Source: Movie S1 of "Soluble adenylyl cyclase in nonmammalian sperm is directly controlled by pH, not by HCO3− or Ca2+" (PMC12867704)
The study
The authors study how soluble adenylyl cyclase, the enzyme that makes the messenger cAMP, is regulated in sperm of sea urchin and salmon, and how cAMP relates to sperm motility.

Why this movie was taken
It is part of the tests of cAMP itself on sperm movement. Quiescent sperm of the sea urchin Arbacia punctulata were kept in artificial seminal fluid (high potassium, pH 6.7) and loaded with DEACM-caged cAMP, an inactive form that frees cAMP inside the cell when lit. During the recording they receive a flash of UV light (390 nm in the methods). There is one grey-scale panel with no printed clock, label or scale bar. The methods describe dark-field illumination on an inverted microscope, in which sperm look bright on black; brightness is not stated to report cAMP. Sea urchin sperm were recorded at 25 frames per second, but many frames in this file are duplicates, so its real timing is unsure. The frame of the flash and the scale are not given.

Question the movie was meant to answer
Does the movement of the sperm change after the light flash or stay the same, and if it changes, when and in how many cells?

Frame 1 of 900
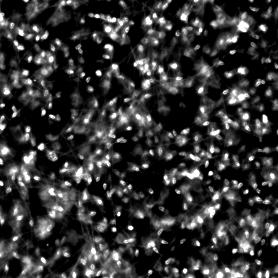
These are sea urchin sperm held in the resting state they keep inside the male. Each cell has a compact head packed with DNA, a mitochondrion at its base that supplies ATP, and a long flagellum whose dynein motors bend it. In other work on sea urchin sperm, acidic cytoplasm keeps dynein and respiration low; spawning into seawater lets Na+/H+ exchange raise internal pH, and the flagellum starts beating. Soluble adenylyl cyclase makes cAMP, which can act through protein kinase A on axonemal proteins and also on the sperm's exchanger and ion channels. Here the high-potassium, pH 6.7 medium should keep the cells depolarised and acidic, so uncaging tests whether cAMP alone, bypassing the cyclase, can start beating under these conditions.

The sperm are crowded, many in loose clumps and at different depths, which explains the hazy heads among the sharp ones. In-focus heads are compact ovals without motion streaks, and faint thin threads between some clumps are probably flagella, visible as fairly straight lines rather than blurred arcs. That fits quiescence, but one frame cannot prove it: slow drift or occasional beating would look the same. Nothing here shows whether the flash has occurred, so the following frames must set the baseline.

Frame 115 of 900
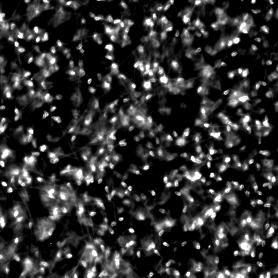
The sperm stay quiescent through this stretch. Clumps keep their neighbours, and most heads that can be followed shift by less than a head length, many in a similar direction, with small turns. That pattern fits slow fluid drift plus Brownian jostling. A few heads sharpen or fade, probably by changing depth. Sea urchin sperm swimming in seawater cover many head lengths per second, so even with the uncertain timing, a swimming population should have been reshuffled.

Some thin threads, probably flagella, remain visible as straight lines in nearly the same places, which supports the earlier reading that dynein is not driving regular bending. Weak twitching or beating in tethered cells could still be missed at this sampling.

Nothing marks the flash, so this may be the pre-flash baseline, with the cAMP still caged and the acidic, high-potassium medium holding motility off. If uncaging has already happened, it has produced no visible swimming yet.

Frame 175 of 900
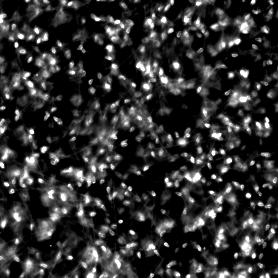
The sperm remain quiescent, with no sign that any cell has begun to swim. Isolated heads and clump members shift by less than about a head length, mostly in the same direction as their neighbours. Such shared displacement points to the fluid carrying them, since self-propelled cells would each follow their own curved path. Some heads also turn slightly or sharpen and fade, as expected from Brownian rotation and small changes in depth.

The clumps keep their shape and membership, and the thin threads that are probably flagella stay nearly straight. Sustained beating would probably tug on loosely held neighbours, so dynein is probably still largely inactive, in keeping with an acidic, depolarised cell. Weak twitching could still escape this sampling.

The flash still cannot be placed, so this interval either extends the baseline or shows no early swimming response to released cAMP.

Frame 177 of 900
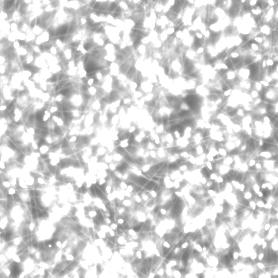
The sperm are now probably receiving the UV flash, which should cleave the DEACM cage and free cAMP inside them. The whole field brightens abruptly by frame 176, including the fluid between cells, so this is probably flash light reaching the camera by scatter or fluorescence, and it does not measure cAMP. In other work DEACM cages break within nanoseconds, so cAMP should rise during the flash itself, without needing soluble adenylyl cyclase.

The cells have not visibly responded: heads and clumps keep their positions. The extra light also reveals many thin, nearly straight flagella crossing the gaps, most without visible bending waves, which strengthens the earlier reading that these axonemes are at rest. Two frames are too short for protein kinase A signalling or swimming to be judged, and saturation hides small movements. The preceding stretch, left open in earlier notes, can now probably be taken as the pre-flash baseline.

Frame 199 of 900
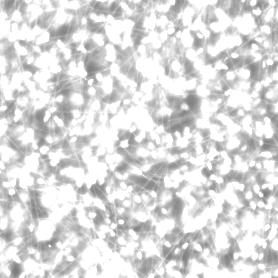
The sperm still show no swimming response while the presumed UV light stays on and cAMP should be accumulating inside them. The field remains bright throughout the interval, so this is a sustained exposure rather than a brief pulse, and uncaging probably continues throughout. Heads in the gaps stay beside the same neighbours with only small shifts or turns, clumps keep their outlines, and many flagella still cross the spaces as nearly straight threads. Small changes in which threads are visible fit drift or focus, and do not show a bending wave.

The lack of movement could mean that released cAMP cannot overcome dynein inhibition in acidic cytoplasm, or that signalling through protein kinase A needs longer. If cAMP opens ion channels, the high-potassium medium would probably blunt the voltage change. Saturation hides many heads, so weak beating or a few responders could be missed; the frames after the light goes off will be a better test.

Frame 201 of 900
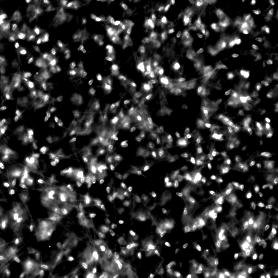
The sperm come out of the presumed UV exposure still quiescent, now probably holding freed cAMP. The field drops back to dark by frame 200, so uncaging should have stopped; the light lasted about 24 frames, roughly a second if the file truly runs at 25 frames per second. From here the cAMP level should depend on what was released and on how fast phosphodiesterases break it down, which this movie does not report.

With the saturation gone, single heads are again compact ovals without streaks, next to the same neighbours as during the light, and the clumps keep their outlines. This weakens the earlier concern that glare was hiding many responders: no widespread swimming had begun by the end of the exposure. Flagella are again mostly too faint to judge, so weak beating remains possible. A slower response through protein kinase A is not excluded, and the coming frames will test it.

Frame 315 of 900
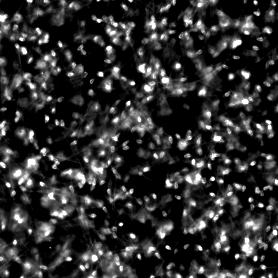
One sperm swims through the field while nearly all its neighbours stay quiescent after the presumed UV exposure. From about frame 219, some 20 frames after the light ends, a single blurred, head-sized cell enters from beyond the field edge and threads between the clumps at about one head length per frame (25 or so per second if the file runs at 25 frames per second), until it is lost in a crowded clump near frame 245. Along its way, heads at the edges of clumps are pushed, turn and sharpen, then settle into new places, probably moved by its flagellum or wake.

This cell's dynein is evidently active, but it arrives already swimming, so its start was not seen. It may have responded to cAMP outside the field or been one of a few sperm already motile; one cell cannot decide.

The other single heads can be matched beside the same neighbours over these 114 frames, and no other cell is seen to swim. In other work, cyclic nucleotide channels and the flagellum respond within about a second, so slow signalling is a weaker explanation for their stillness. Acidic cytoplasm probably keeps their dynein inhibited despite cAMP, though insufficient loading or uncaging, or rapid phosphodiesterase breakdown, could give the same result.

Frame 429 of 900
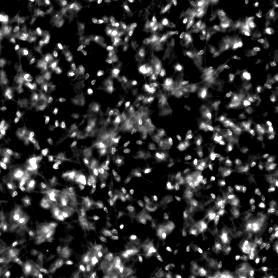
Nearly all the sperm remain quiescent through a second long stretch after the presumed flash, and no cell swims through, so a delayed cAMP response of the population is becoming less likely. Isolated heads stay beside the same neighbours and move gradually by less than about a head length, often together, as expected from drift. In one clump, heads start to rock in abrupt, irregular jerks without leaving it. Heads elsewhere rocked similarly, if more weakly, before the light, so this is probably Brownian motion on a loose tether, although an intermittent flagellar twitch is possible.

One probable block is the sperm's Na+/H+ exchanger, SLC9C1. In other work on the sea urchin exchanger, hyperpolarisation activates it, and cAMP only shifts that activation by about 20 mV to less negative voltages (PMC6052114). In high potassium the membrane should stay too depolarised for this shift to matter, so the cytoplasm would stay acidic and dynein inhibited even with cAMP present. This movie measures neither voltage, pH nor cAMP, so poor uncaging or cells unable to swim remain alternatives.

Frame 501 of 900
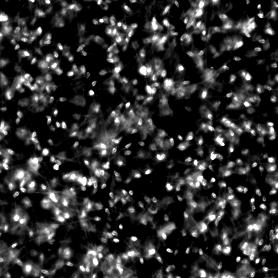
The sperm remain quiescent, now about 300 frames after the presumed flash, or some 12 seconds if the file runs at 25 frames per second. Single heads move by less than about a head length beside the same neighbours, many in a common direction, while others turn, sharpen or fade as drift and Brownian rotation would make them. Clumps keep their members apart from slight rearrangement at their edges. One thin thread, probably a flagellum, crosses a clump as a nearly straight line in almost the same place through most of the interval, so that axoneme shows no large bending wave.

No swimming cell is detectable in this stretch, so the lone sperm that crossed the field soon after the light was not the first of a growing minority. Continued stillness is becoming weaker evidence about cAMP itself, because phosphodiesterases may by now have broken down much of what was released. The most informative period was the first seconds after the light, and it showed only that one swimmer.

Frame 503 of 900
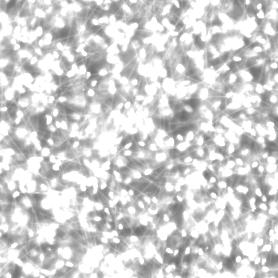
The sperm are probably receiving a second UV exposure, which should release cAMP from whatever caged compound the first one left intact. The whole field brightens abruptly between frames 501 and 503, fluid included, much as it did near frame 176, so this again reads as flash light and does not measure cAMP. A renewed rise would matter because phosphodiesterases may have removed much of the first release. The earlier notes assumed a single flash; the test now appears to be repeated on the same cells, though the remaining caged pool is unknown.

The cells have not visibly responded yet: heads and clumps stay in place. The extra light again reveals many flagella as thin, mostly straight threads without obvious bending waves. This second look, some 300 frames after the first exposure, makes widespread unseen beating less likely. Two frames are too few to judge the new response, and saturation could hide weak movement.

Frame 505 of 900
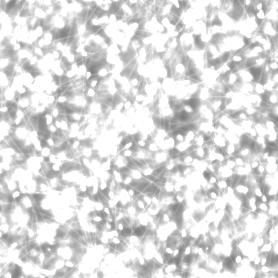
The sperm do not visibly respond in these first moments of the probable second UV exposure, while more cAMP should be being freed inside them. Heads and clumps hold the same positions from frame to frame. The slightly brighter field is probably the light settling, or the codec catching up with it, and says nothing about the cells.

Flagella in the gaps now show a little more clearly, as nearly straight threads along the same lines as before. In other work, sea urchin sperm flagella beat at tens of cycles per second, so even this interval, about 80 milliseconds if the file runs at 25 frames per second, would span several beats, and active flagella should blur into fans. None does in the gaps where threads can be seen, which supports dynein being at rest there. Flagella inside the saturated clumps cannot be judged, and it is too early to rule out a response to this second release.

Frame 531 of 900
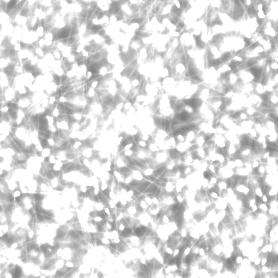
The sperm still do not swim as the probable second UV exposure continues, although more cAMP should be accumulating inside them. The light has now lasted about 28 frames, slightly longer than the first exposure, so too brief a light pulse is a less likely reason for the lack of response, though poor loading or an exhausted caged pool remains possible.

Heads beside the gaps shift or turn by less than a head length and keep their neighbours, while clumps hold their outlines, as drift and Brownian rotation would produce. In one gap, a set of crossing flagella stays nearly straight along almost the same lines throughout, so those axonemes are not beating steadily. If cAMP is activating protein kinase A, that phosphorylation is probably not enough to release dynein from inhibition by acidic cytoplasm. Saturated clumps could still hide weak twitching.

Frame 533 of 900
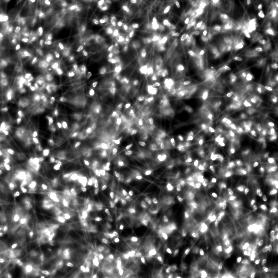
The sperm are still quiescent as the second probable UV exposure comes to its end, so this further release of cAMP has started no widespread swimming. At frame 533, after about 30 frames of light, the field has lost most of its brightness but the fluid is still hazier than in the dark stretches, so the light is probably just going off and uncaging is nearly over. From here cAMP should mainly decline as phosphodiesterases degrade it, though the movie does not report its level.

With most of the glare gone, heads are again compact ovals without motion streaks, and those beside the gaps match their positions under the light. Clumps that were saturated resolve into separate, sharp heads, so no large group of vigorous swimmers was hidden inside them. Flagella stand out in the remaining light as nearly straight threads along the same lines in the gaps, as expected if their dynein is at rest. Weak twitching, or a response that develops over the next seconds, is still possible, so the coming frames are the second post-release test.

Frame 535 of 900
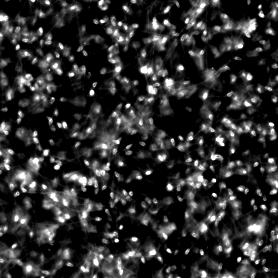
The sperm stay quiescent as the second probable UV exposure finishes, the moment when cAMP freed inside them should be near its highest, unless phosphodiesterases are already outpacing its release. Individual heads, clump edges and even a curved pair of touching cells keep the same positions and orientations, so nothing has begun to swim. This is only about 80 milliseconds if the file runs at 25 frames per second, but a fast-swimming sperm would still probably shift by about two head lengths.

The flagella fade from view as the last of that light goes, which reflects weaker illumination and does not show a change in beating. Any slower response to this release remains to be tested.

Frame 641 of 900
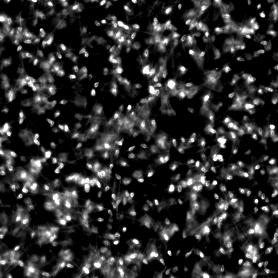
The sperm remain quiescent after the second probable cAMP release, and this time no single swimmer crosses the field in the seconds that should be most informative. Over about 106 frames, some 4 seconds if the file runs at 25 frames per second, isolated heads keep their neighbours and shift together by less than a head length, as carried cells would. The clumps only loosen, turn or refocus slightly.

Beside one chain of heads, a bundle of nearly parallel threads, probably flagella, gradually comes into view and then stays straight along the same line. A change in depth or tilt probably exposed it, and axonemes with active dynein would not be expected to hold that shape.

Two exposures without a population response make a chance miss unlikely but share the same cells and loading. The lone swimmer after the first is probably unrelated, since more cAMP recruited no others. In other work, ammonium, which alkalinises the cytoplasm, can start quiescent sea urchin sperm swimming; that test here would help separate an acid block from damaged cells, though it would not verify uncaging.

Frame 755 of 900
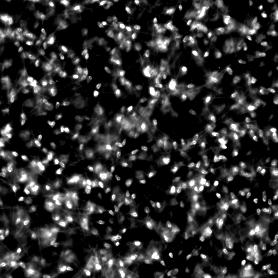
Nearly all the sperm remain quiescent through a second long stretch after the repeat release, now about 220 frames past it, or some 9 seconds if the file runs at 25 frames per second. Single heads still move less than about a head length beside the same neighbours, many in a common direction. One touching pair parts slightly side by side and then closes up again, while a nearby head turns in place. Such slow, reversible changes fit Brownian rotation and loose adhesion better than flagellar thrust. In one clump, heads still rock in the abrupt jerks that were present before this second release, without getting free, so that movement is not a new response to it. The thread bundle beside the chain of heads has become fainter, probably through another change in depth or tilt.

A delayed response of the population is therefore unlikely after either exposure. In salmonid sperm, other work links cAMP to the start of motility, whereas in sea urchin sperm raising internal pH appears to be the main switch for dynein. The stillness here fits cAMP being insufficient while the cytoplasm stays acidic, provided uncaging worked and the cells are healthy.

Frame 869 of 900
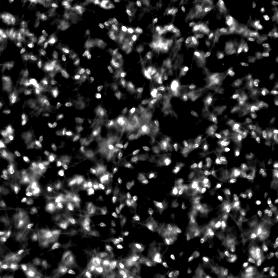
The sperm are still quiescent some 335 frames after the second presumed cAMP release, or about 13 seconds if the file runs at 25 frames per second, and no third exposure of similar length occurs in this interval. Isolated heads across the field shift together by less than a head length, as carried cells would. At one clump edge, a head that looked single gradually resolves into two side by side, probably by turning or rising into focus. Beside another clump, thin, nearly straight threads, probably flagella, come into view without a bending wave.

So far, the population moves the same before and after both exposures; the only swimmer is the lone cell that crossed the field after the first, already moving when it appeared. If uncaging worked, raised cAMP is not sufficient to start the great majority of these cells in high potassium at pH 6.7, probably because dynein stays acid-inhibited. That does not show cAMP is dispensable once the cytoplasm alkalinises: it could still tune an active flagellum.

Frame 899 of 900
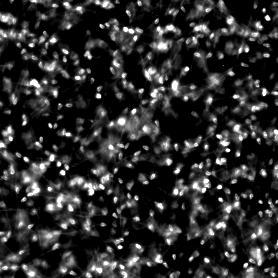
The sperm end the recording as quiescent as they began it, with no delayed swimming and no third exposure in this last second or so. Isolated heads shift by a fraction of a head length, mostly in the same direction as their neighbours, as fluid drift would carry them. One touching pair resolves into two separate heads, probably by Brownian rotation or weak adhesion giving way. Threads beside the clumps, probably flagella, stay nearly straight, consistent with resting dynein.

Across the movie, then, neither presumed cAMP release visibly changed the movement of the population. Only one sperm swam, after the first exposure; it came in from outside already moving, so it cannot be credited to cAMP. If uncaging worked, the product of soluble adenylyl cyclase is not enough to start most axonemes in this acidic, depolarised state. That probably places the block at cytoplasmic pH, with cAMP acting alongside or after alkalinisation. The movie alone cannot confirm this without a cAMP readout and proof that the resting cells can swim, and faint twitching could have escaped detection.

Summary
Nearly all these sea urchin sperm stay quiescent throughout. Dynein motors along the axoneme bend the flagellum when active, using mitochondrial ATP. In other work, raising cytoplasmic pH through Na+/H+ exchange is the main start signal, while cAMP from soluble adenylyl cyclase can act through protein kinase A and by shifting the exchanger's voltage dependence (PMC6052114). High potassium at pH 6.7 should keep the cells depolarised and acidic.

Before the first light (frames 1 to about 175, some 7 seconds if the file runs at 25 frames per second), the sperm only drift and jostle. The field brightens at about frames 176–199 and again from about 503 to 533. These are probably two UV exposures, each freeing cAMP without the enzyme. Neither sets the population swimming, during the light or in the 300 and 365 or so frames that follow. One lone sperm swims through the field at about frames 219–245, jostling the clumps it passes. Over the whole movie, fluid carries the field about two head lengths. Probably acidic cytoplasm keeps dynein inhibited despite cAMP.

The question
Movement stays the same for the population. Of roughly 280 heads followed in short windows before, between and after the exposures, typical movement apart from drift is the same, about a tenth of a head length in 20 frames. One cell swims, at about one head length per frame, entering some 20 frames after the first light ends. It was already moving when it appeared, so it gives no onset time and cannot be tied to cAMP; none appears after the second light. Under the light (frames 199, 503–531), visible flagella stay nearly straight.

The movie answers clearly for sustained swimming, but only partly for weak twitching, which clumps and faint flagella could hide. Why nothing more changed is not answered: the movie shows neither cAMP release nor that the resting cells can swim. In the companion salmon movie with the same caged compound, most sperm start swimming within about 20 frames of the flash, so the compound can work in sperm, though that does not prove loading or release here.

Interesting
1. The lone swimmer (frames 219–245) shows that at least one sperm here can drive its flagellum. It may be a rare motile cell or a responder from outside the field. Sure that a head-sized cell crosses, unsure why it swims; a longer, wider recording before the light, and UV-only controls without caged cAMP, would tell.

2. Many flagella rest nearly straight, some in near-parallel bundles (frames 199, 503, 641). Resting dynein may let axonemes relax to a straight form and lie together. Fairly sure of the straightness, less of the bundling; high-speed imaging of isolated sperm before and after ammonium would test whether alkalinisation starts bending from this form.

3. A few heads held in clumps rock in abrupt jerks, most strongly in one clump from about frame 315 to 810, but others did so before any light. A loose tether and Brownian motion are likeliest; intermittent twitching is possible. Low confidence; imaging tethered flagella at high speed, with a cAMP sensor, would decide.

